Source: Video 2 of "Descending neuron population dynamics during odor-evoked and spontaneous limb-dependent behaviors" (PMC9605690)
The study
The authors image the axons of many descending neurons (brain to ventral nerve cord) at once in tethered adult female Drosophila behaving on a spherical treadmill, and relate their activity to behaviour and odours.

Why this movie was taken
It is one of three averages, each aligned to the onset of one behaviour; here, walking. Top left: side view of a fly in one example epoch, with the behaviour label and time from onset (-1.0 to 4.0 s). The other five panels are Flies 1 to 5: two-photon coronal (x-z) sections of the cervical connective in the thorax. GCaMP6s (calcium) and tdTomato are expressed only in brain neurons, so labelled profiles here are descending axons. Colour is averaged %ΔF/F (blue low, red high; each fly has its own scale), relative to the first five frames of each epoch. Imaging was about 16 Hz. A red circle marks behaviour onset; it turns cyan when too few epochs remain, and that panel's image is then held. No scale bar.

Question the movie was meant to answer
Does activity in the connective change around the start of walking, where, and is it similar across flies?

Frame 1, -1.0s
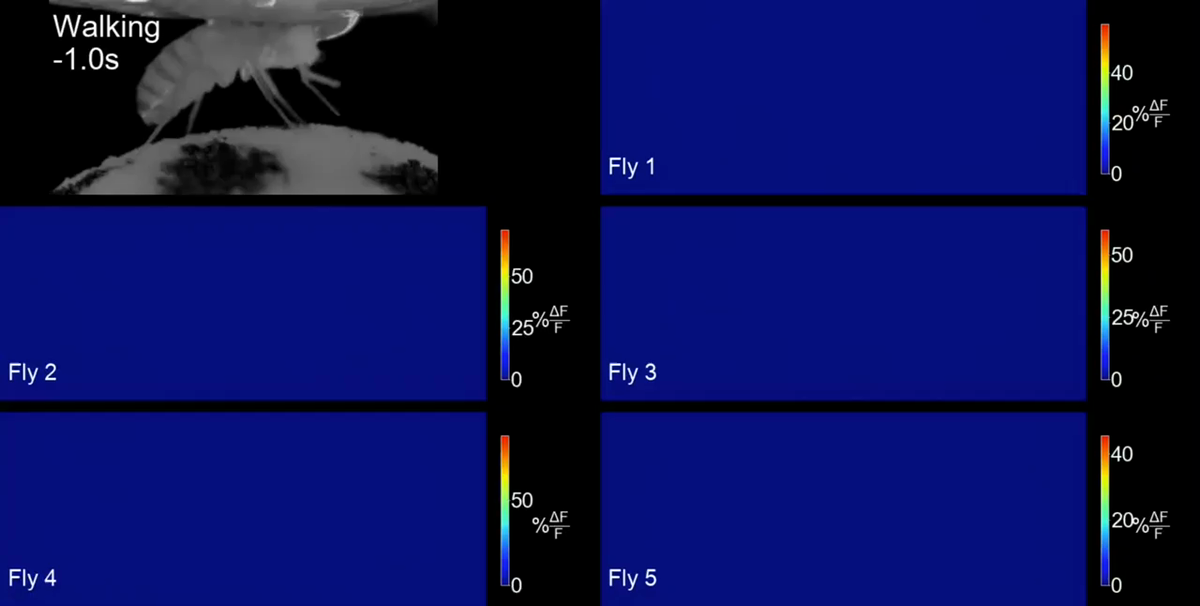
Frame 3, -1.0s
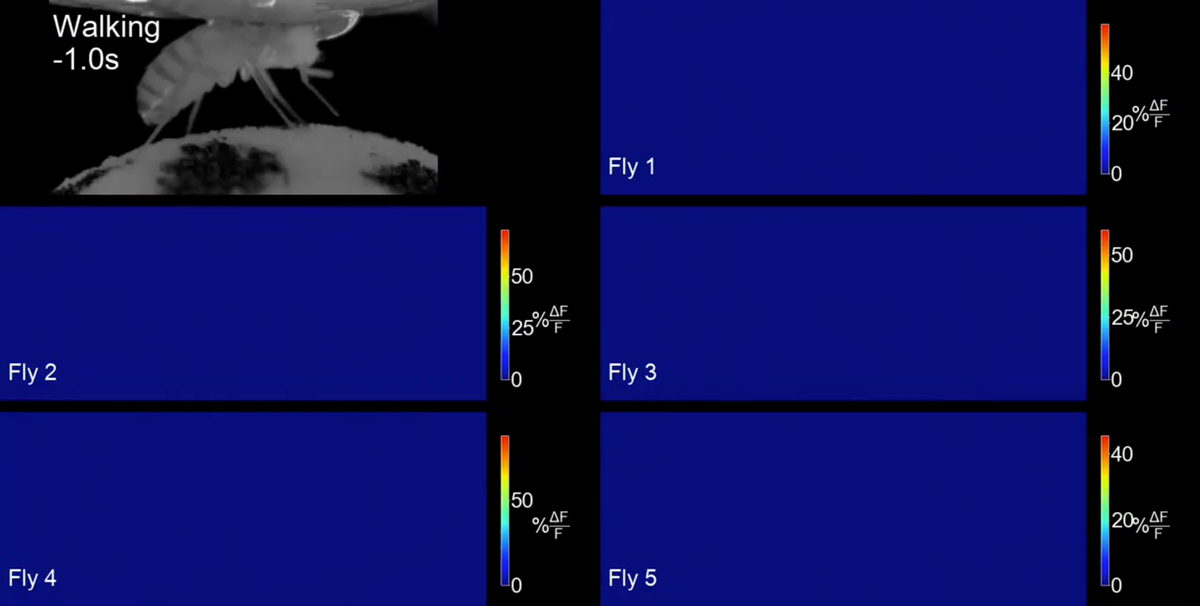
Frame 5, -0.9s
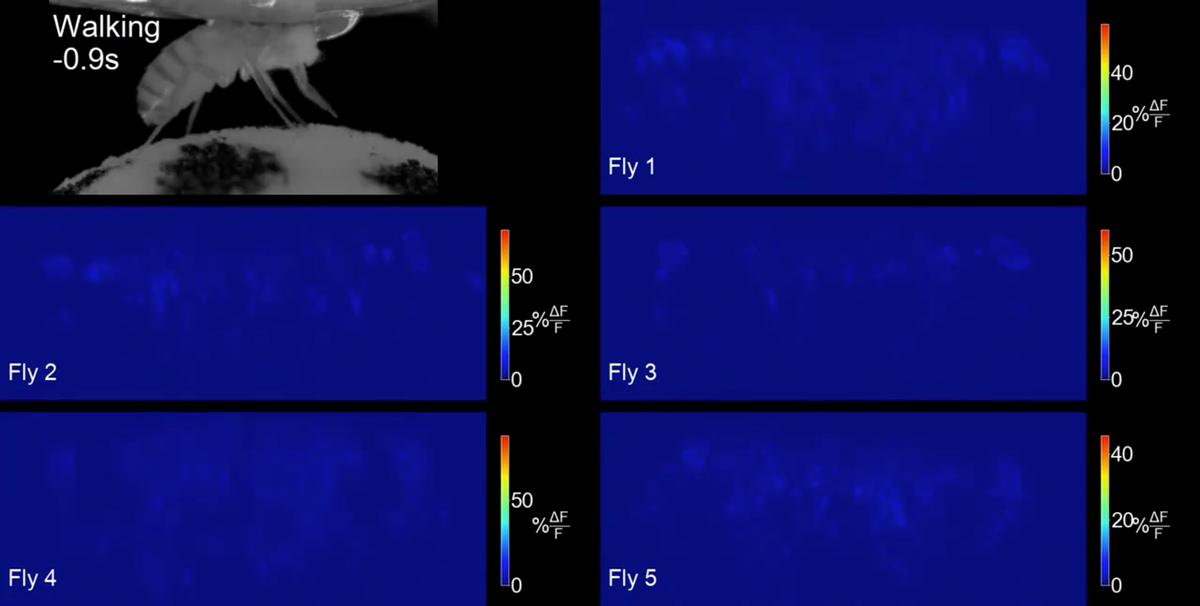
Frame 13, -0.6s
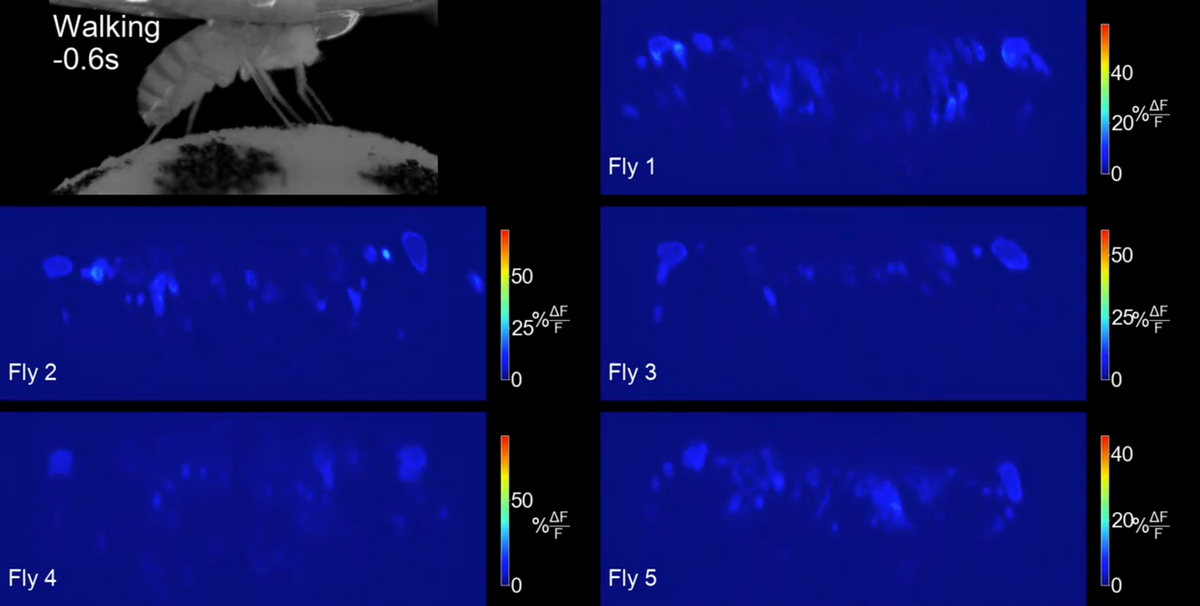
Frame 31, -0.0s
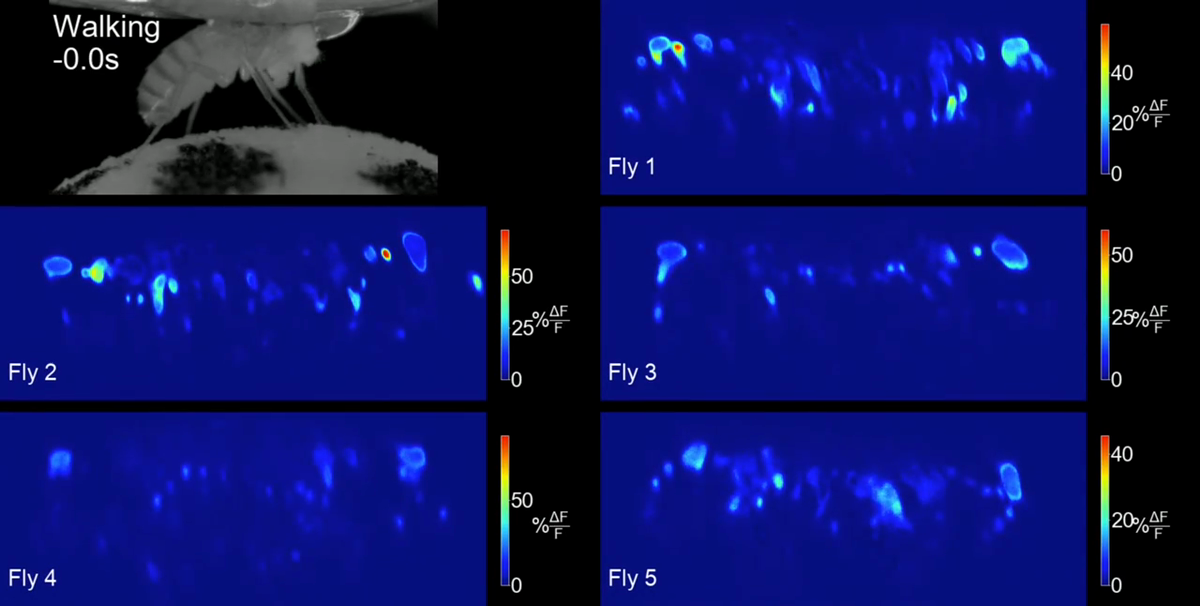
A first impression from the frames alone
Smooth calcium ramp in all five flies begins almost a full second before scored walking and may already be under way in the baseline window. Seen: faint positive patches at about -0.9 s sit in the same places as the profiles that sharpen by -0.6 s and climb without a step through onset. No clean flat period is seen outside the frames that define zero, so the true start of the rise could lie before -1.0 s, and all later %ΔF/F values could be underestimates. Known: GCaMP6s lags firing, so firing should lead the fluorescence. Inference: this could be preparatory drive, arousal, unscored small leg movements, or a carry-over from an earlier behaviour. Averaging abrupt starts at varied times would also look smooth.

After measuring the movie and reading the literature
Start time of pre-walking calcium rise is unreliable
In 5 of 5 flies the averaged calcium signal in neck axons rises smoothly before walking is scored, but the apparent start at about -0.9 s is set by the choice of baseline, and blurring by denoising software plus unscored movement could produce much, though in our model not all, of the rise.

Descending axons carry commands from brain to nerve cord, so calcium rising well before walking would suggest advance preparation. The tests that could decide this, non-denoised single epochs aligned to first tracked movement, cannot be run from these rendered averages. What follows separates what is seen from what is inferred.

Seen: in 5 of 5 flies the averaged axon profiles brighten smoothly before scored onset; 68 of 80 profiles pass a small threshold by -0.5 s while background stays near zero. At onset they hold 26-45% of their +2 s level, with no step.

The start time is not biological evidence. Zero is the mean of the first five frames, so a steady trend must cross zero near -0.87 s; walking crossings were -0.82 to -0.94 s and grooming crossings -0.85 to -0.93 s. The noisy rest movie did not follow this in 4 of 5 flies. The reader was right that the rise is already under way in the baseline.

Processing may supply much of the apparent lead. Denoising drew on 30 frames either side, about 1.9 s, and the authors' check excludes a net delay but not symmetric blur. In simulation a firing step at onset becomes a ramp with 18-24% of the +2 s level at onset. That falls short of the observed level in 5 of 5 flies. A filter improves the fit in 4 of 5, but Fly 1 fits better without it, and all five still prefer firing before the label. The rise slowing at onset in Flies 1, 2 and 5 is also unexplained. Use of denoised frames in Video 2 is inferred; the averaging text says 'raw'.

Unscored movement is a plausible contributor. The example fly lifts a foreleg before onset, and 5 of 8 printed Video 1 onsets had some ball motion in the preceding second. Against this, 3 of 8 were still and mean ball motion jumps only at the label. In those three, denoised signal did not rise from -1.0 to -0.6 s, then rose slightly: against a full-second ramp, but compatible with blur or a short real lead.

My attempts to prove leakage from pixels failed or split: regression was matched by a perfect-denoiser control, residual correlation was flat, and antennal contacts gave one case each way. The raw Video 1 average was too noisy to tell.

Whole-brain work already reports some regions rising hundreds of milliseconds before spontaneous walk. A short real lead remains possible here; a one-second lead is not established.

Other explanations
(a) True preparatory drive, about 17%. For: residual early offset in 5 of 5 walking flies; some brain regions rise hundreds of ms before spontaneous walk. Against a full-second lead: in Video 1, 3 of 3 onsets preceded by a still ball (kept frames 47, 198, 237) show no denoised rise from -1.0 to -0.6 s, then a small rise of .08, .13, .18 SD by the label; that short lead fits either blur or real drive. Raw pre-rise -0.05 +/- 0.18, denoised +0.09 +/- 0.09 (n=10): neither differs from zero, nor from each other, so this is uninformative.
(b) Unscored movement or label lag, a likely contributor. For: 5 of 8 Video 1 onsets with printed traces had at least one ball-motion value above 10 in the preceding second; foreleg lifts in one example epoch. Against: 3 of 8 were still, and mean ball motion stays at 7-9 until it jumps to 20 at the label.
(c) Averaging starts at varied times: plausible, cannot be separated without single epochs.
(d) Carry-over from earlier walking: unlikely (<5%), since calcium would fall; other preceding behaviours not excluded.
(e) Arousal: not testable.
(f) Colour or compression artefact: not supported; background stays near zero.

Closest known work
Nearest: PMC10168698 (Aimon 2023; passages opened). Brain activity aligned to walk onset at 30 Hz; most regions rise at or after onset, some (for example posterior slope) rise hundreds of ms before spontaneous walk; the authors raise undetected preparatory movements. Same: calcium before scored walk and the caveat. Differs: brain regions rather than individual descending axons, shorter lead.
PMC10555843 (SUPPORT 2023; passages opened): DeepInterpolation predicts a frame from past and future frames and is biased when dynamics are fast for the frame rate. Same: possible mechanism. Differs: voltage imaging, other data.
PMC9605690 (source, opened).
Abstracts only: PMC12778575, PMC12279373, PMC6197219.
Left as new: only the point that the start time in these particular averages is not interpretable, and a possible unexplained residual lead.

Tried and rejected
(1) Regression of denoised on simultaneous raw GCaMP in Video 1 (34 ROIs) gave a symmetric triangle, 46% of weight on future frames (CI 43-49). A causal control gave -7%, but a perfect-denoiser control gave nearly the same triangle: not proof of leakage.
(2) Residual correlation of denoised with the raw remainder was near zero at all lags: no support for leakage.
(3) Split-half differences: positive within about 1.6 s, peak .041 +/- .014, near zero at 1.9 s; suggestive only, real local differences could do it.
(4) Rise times of 104 denoised transients: minimum 0.8 s, median 2.0 s; fits blur or slow behaviour.
(5) Video 5, putative DNx01: of 2 informative rows, one rose (about 10% of scale) before first modelled contact at frame 73, and one lagged contacts; playback rate unknown. Split result.
(6) A first ROI segmentation merged into one region and was redone.

